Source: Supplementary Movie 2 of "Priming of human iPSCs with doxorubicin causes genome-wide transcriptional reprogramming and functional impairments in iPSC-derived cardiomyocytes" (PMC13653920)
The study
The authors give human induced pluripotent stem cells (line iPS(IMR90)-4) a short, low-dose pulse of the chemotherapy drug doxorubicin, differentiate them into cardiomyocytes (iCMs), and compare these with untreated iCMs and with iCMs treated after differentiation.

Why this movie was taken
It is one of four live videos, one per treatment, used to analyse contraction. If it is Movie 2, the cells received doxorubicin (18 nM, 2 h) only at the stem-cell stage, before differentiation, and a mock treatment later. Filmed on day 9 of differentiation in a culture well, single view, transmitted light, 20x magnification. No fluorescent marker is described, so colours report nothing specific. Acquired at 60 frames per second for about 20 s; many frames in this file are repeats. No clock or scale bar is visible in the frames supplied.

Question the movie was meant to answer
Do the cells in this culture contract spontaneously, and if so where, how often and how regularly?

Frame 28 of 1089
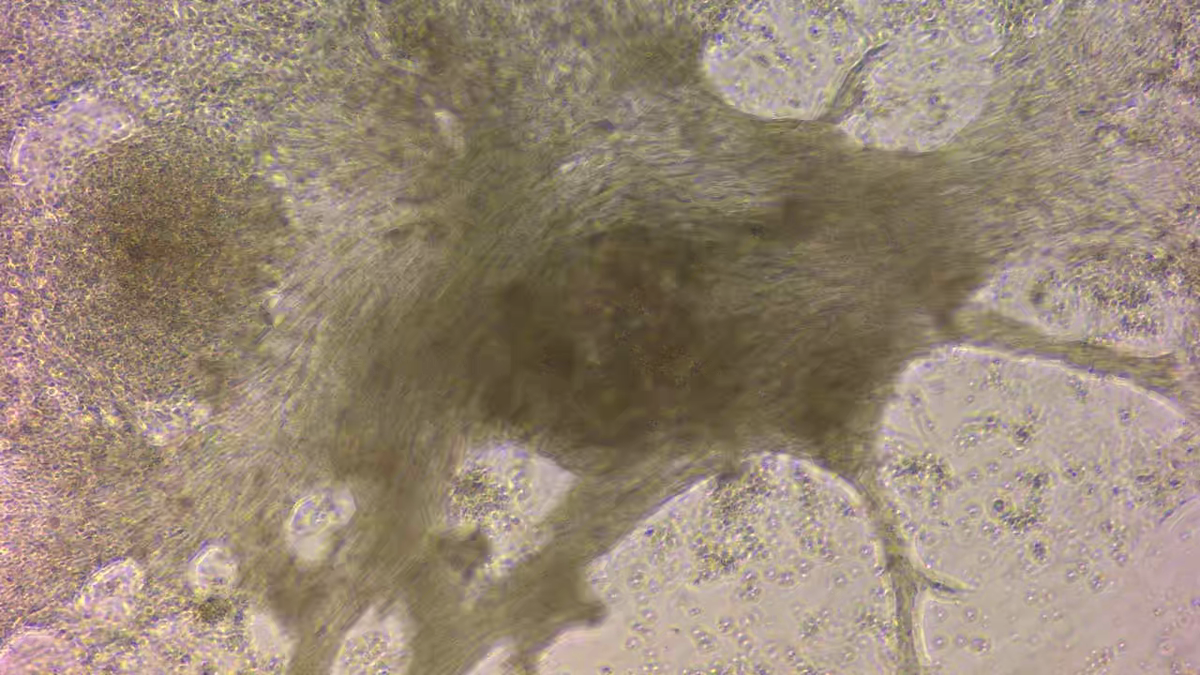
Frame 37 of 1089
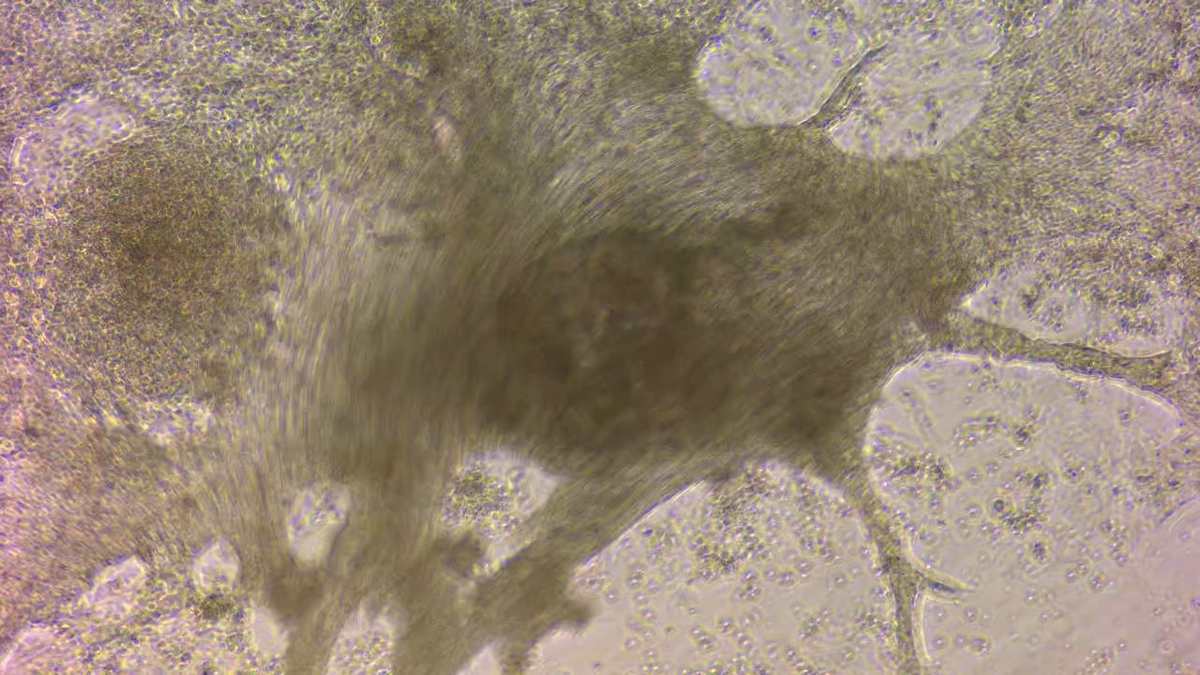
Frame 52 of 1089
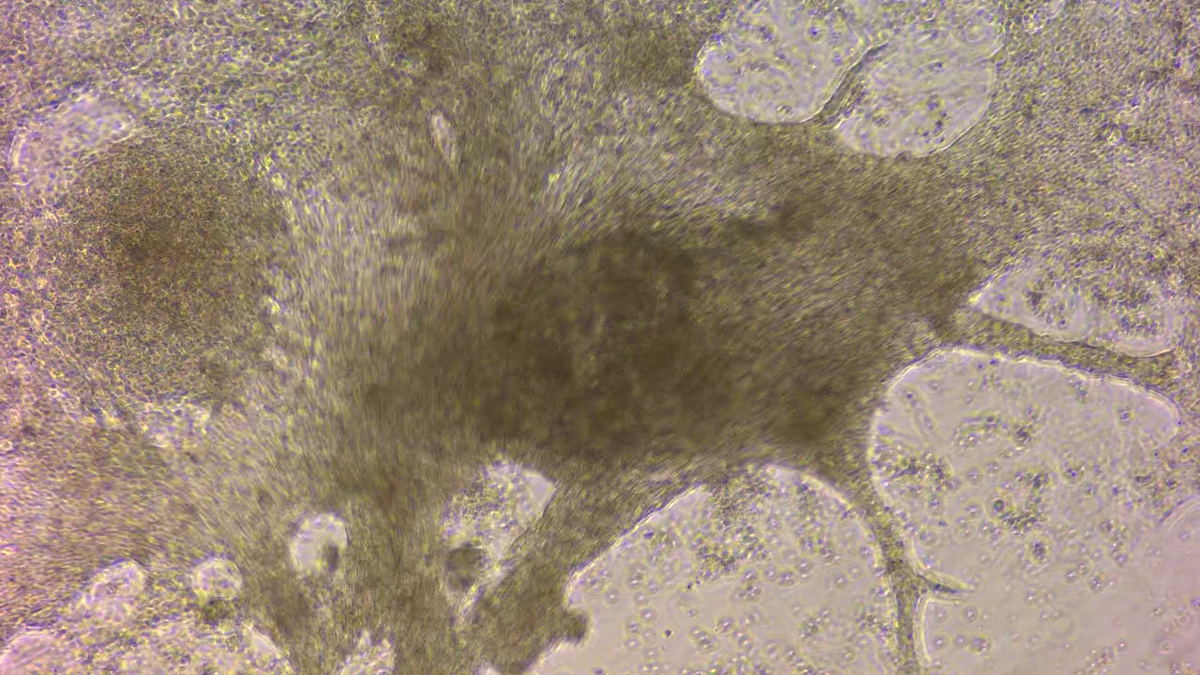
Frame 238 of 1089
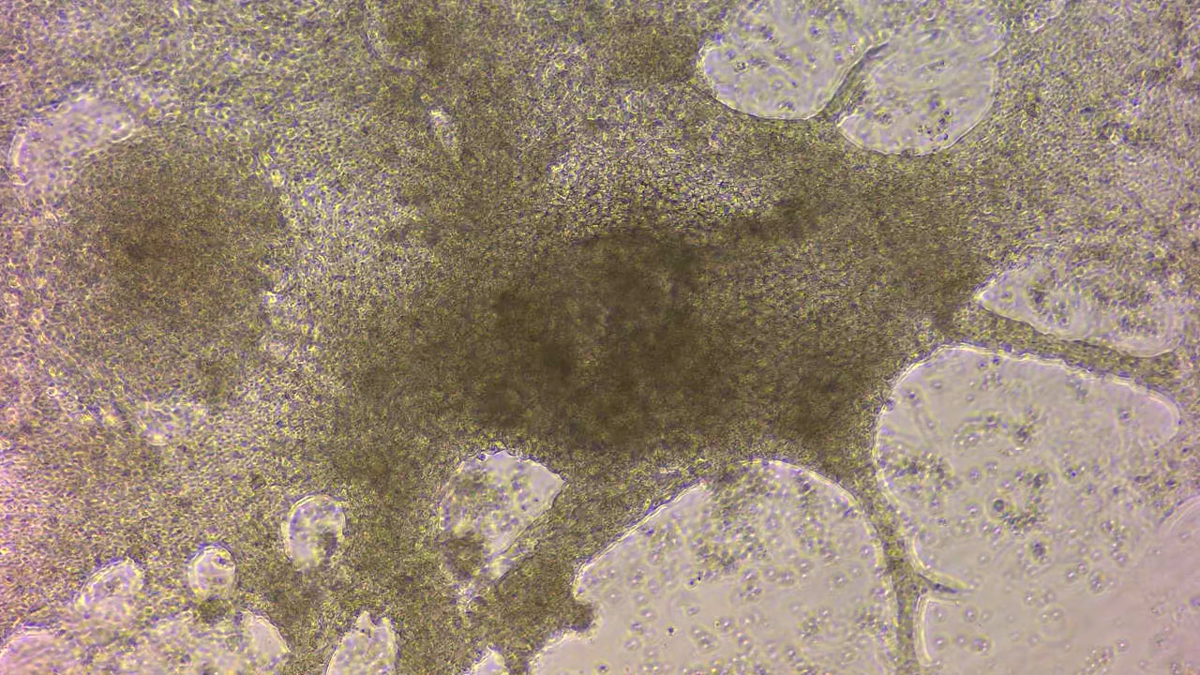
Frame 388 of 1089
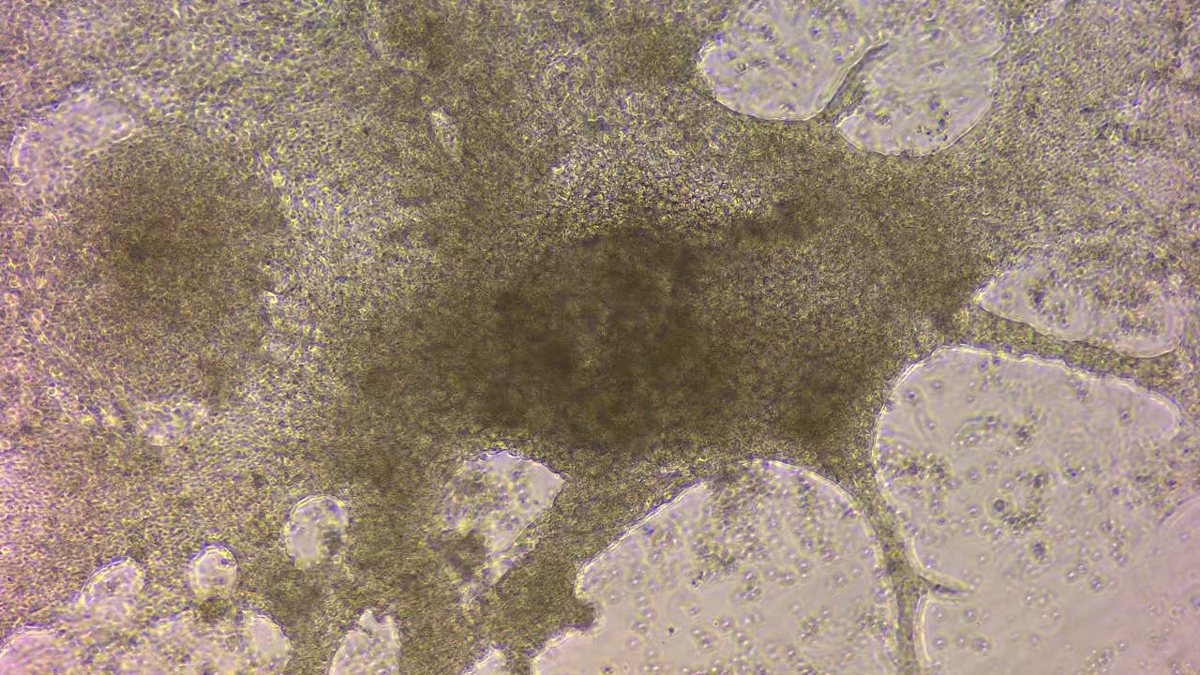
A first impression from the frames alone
The order of contraction reverses within one beat, with no visible intermediate beat. Seen: in the kymograph the first four beats, to about frame 267, have the same two-phase signature. From the fifth beat, near frame 313, the two phases are swapped, and they stay swapped to the end. Frames 28, 93 and 247 show the sheet first drawn toward the far side. Frames 309, 402, 618 and 957 show the strips moving first. No blended pattern is visible between them. The interval shortens at about the same time, from about 1.2 s to about 0.87 s. Inference: a leading site that sped up gradually would be expected to give fusion beats. A site already cycling at 0.87 s should have captured the sheet earlier. The second source was therefore probably silent, blocked from exiting or triggered suddenly, or the conduction route changed abruptly. The origin of each beat may lie outside the field, and contraction order is only an indirect guide to electrical order.

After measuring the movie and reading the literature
Beating heart-cell sheet abruptly swaps its leading side
In one 18-second film of a beating human stem-cell-derived heart-cell sheet, the right flank contracts before the lower left for four beats, then the order reverses from one beat to the next and never reverts in the remaining fifteen, as expected if a different spontaneous pacemaker takes over.

The cause of the event is untested: only electrical or calcium mapping of the whole well could show it, and this file cannot. What follows separates the seen event from its inferred explanation.

A connected sheet of stem-cell-derived heart cells has many cells able to start a beat; the first to fire sets the rate and the direction of spread. Does this sheet change its leader within 18 seconds?

Its order of contraction does change. Duplicates removed, 136 distinct images remain, about 7.5 per second. Local strain shows the right flank shortening first in 4 of 4 early beats. From the fifth beat, whose motion starts at frame 307, the lower-left strips lead in 13 of 15 beats; the other two are ties at this image rate, and none is right-first. The lag is about 0.1 s, and the late side is stretched before it shortens. The swap is clear in three of six blocks. By displacement, 0 of 19 beats are intermediate. Debris in bare gaps is continuous, so this is not a splice.

The rhythm changes too. The mean interval falls from 1.21 to 0.89 s, but the handover interval, 1.13-1.17 s, is normal; shortening begins one interval later, at 0.73 s. A later 1.14 s interval does not restore the old order, so rate alone does not set it.

A pacemaker hand-over is the best reading (about 78%). A new conduction route from an unseen source remains possible (about 14%), and contraction order is an imperfect guide to electrical order. The first reader argued that the missing fusion beats mean a silent, blocked or suddenly triggered source. That is modestly favoured, not shown: in a toy model, hand-over without collision occurs in 59% of runs for a one-beat onset, 40% for two beats and 14% for an eight-beat speed-up. One event cannot decide, and a quick speed-up needs no block.

None of the other three movies changes order (0 of 3), but each is one well for about 20 s. No link with doxorubicin follows, and this file's treatment is inferred; its beats do not match the paper's trace for that treatment.

The paper counts peaks and reports mean frequency; I found no mention of order or leading site, though Fig. 9 could be checked only by its legend. The phenomenon is known: pacemaker regions moved in 21 of 30 recordings of stem-cell cardiomyocyte cultures, and murine and rat sheets do likewise. What remains is one more example and a caution: this well's rate was 0.83 or 1.12 beats per second depending on which side led, so a short clip can mistake a change of leader for a change of rate.

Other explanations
1. Same source, abrupt change of conduction or exit route into the field: about 14%. For: the source may be outside; gaps create several routes. Against: mean interval and irregularity change at about the same beat, which a downstream route change alone does not explain. Untested.
2. Re-entry around the gaps from beat 5: about 4%. For: faster rhythm, holes in the sheet. Against: intervals wander from 0.73 to 1.14 s and tissue rests between beats.
3. Mechanical re-ordering without electrical change: about 3%. Against: local stretch and shortening swap in one beat after a normal-length interval, without reverting at 1.14 s.
4. Splice, aliasing or stage shift: below 1%.

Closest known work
PMC8920264 (opened), nearest: pacemaker translocations in 2D stem-cell-derived cardiomyocyte cultures on electrode arrays; the region moved at least twice in 21 of 30 recordings averaging 19.5 min. Same: cell kind, abrupt jump between opposite sides, stable before and after. Differs: electrical mapping, no doxorubicin, and its examples pass through a transitional state with two simultaneous origins, not seen here. What is left as new: one further example, seen as contraction in a plain video, with 0 of 19 intermediate beats.
PMC9541716 (opened): murine cultures, abrupt unpredictable changes of origin, larger after long intervals. Differs: species, electrodes.
PMC4452796 (opened): neonatal rat monolayers, 1.3-2.8 activation sites driving the sheet in 30 s calcium maps. Differs: species, readout.
PMC12646587 (opened): hiPSC-CM; isoproterenol adds excitation origins, low-dose doxorubicin lowers conduction velocity. Differs: drug on differentiated cells.
PMC5339708 (opened): hPSC-CM source stable over 20 min but changing over days, which runs against switching being universal.
PMC7511828 (opened): contraction order need not follow electrical order.
PMC1853135 tried, not available.

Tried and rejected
Splice, stage shift, brightness step: rejected. Sampling-phase artefact: rejected; folded beats cover many phases and the classes stay apart. Premature capture by the first reversed beat: rejected (handover 1.13-1.17 s). Gradual drift before the switch: not supported; beat 4 is only slightly nearer the second class. Visible local twitching at the lower left between beats 1-4: none found in the late pauses (about 0.3 px or less at frames 149-165 and 221-237), which does not exclude electrical activity or a source outside the field. My first view that absence of fusion carries no information was too strong: the toy model modestly favours an onset over one or two beats.

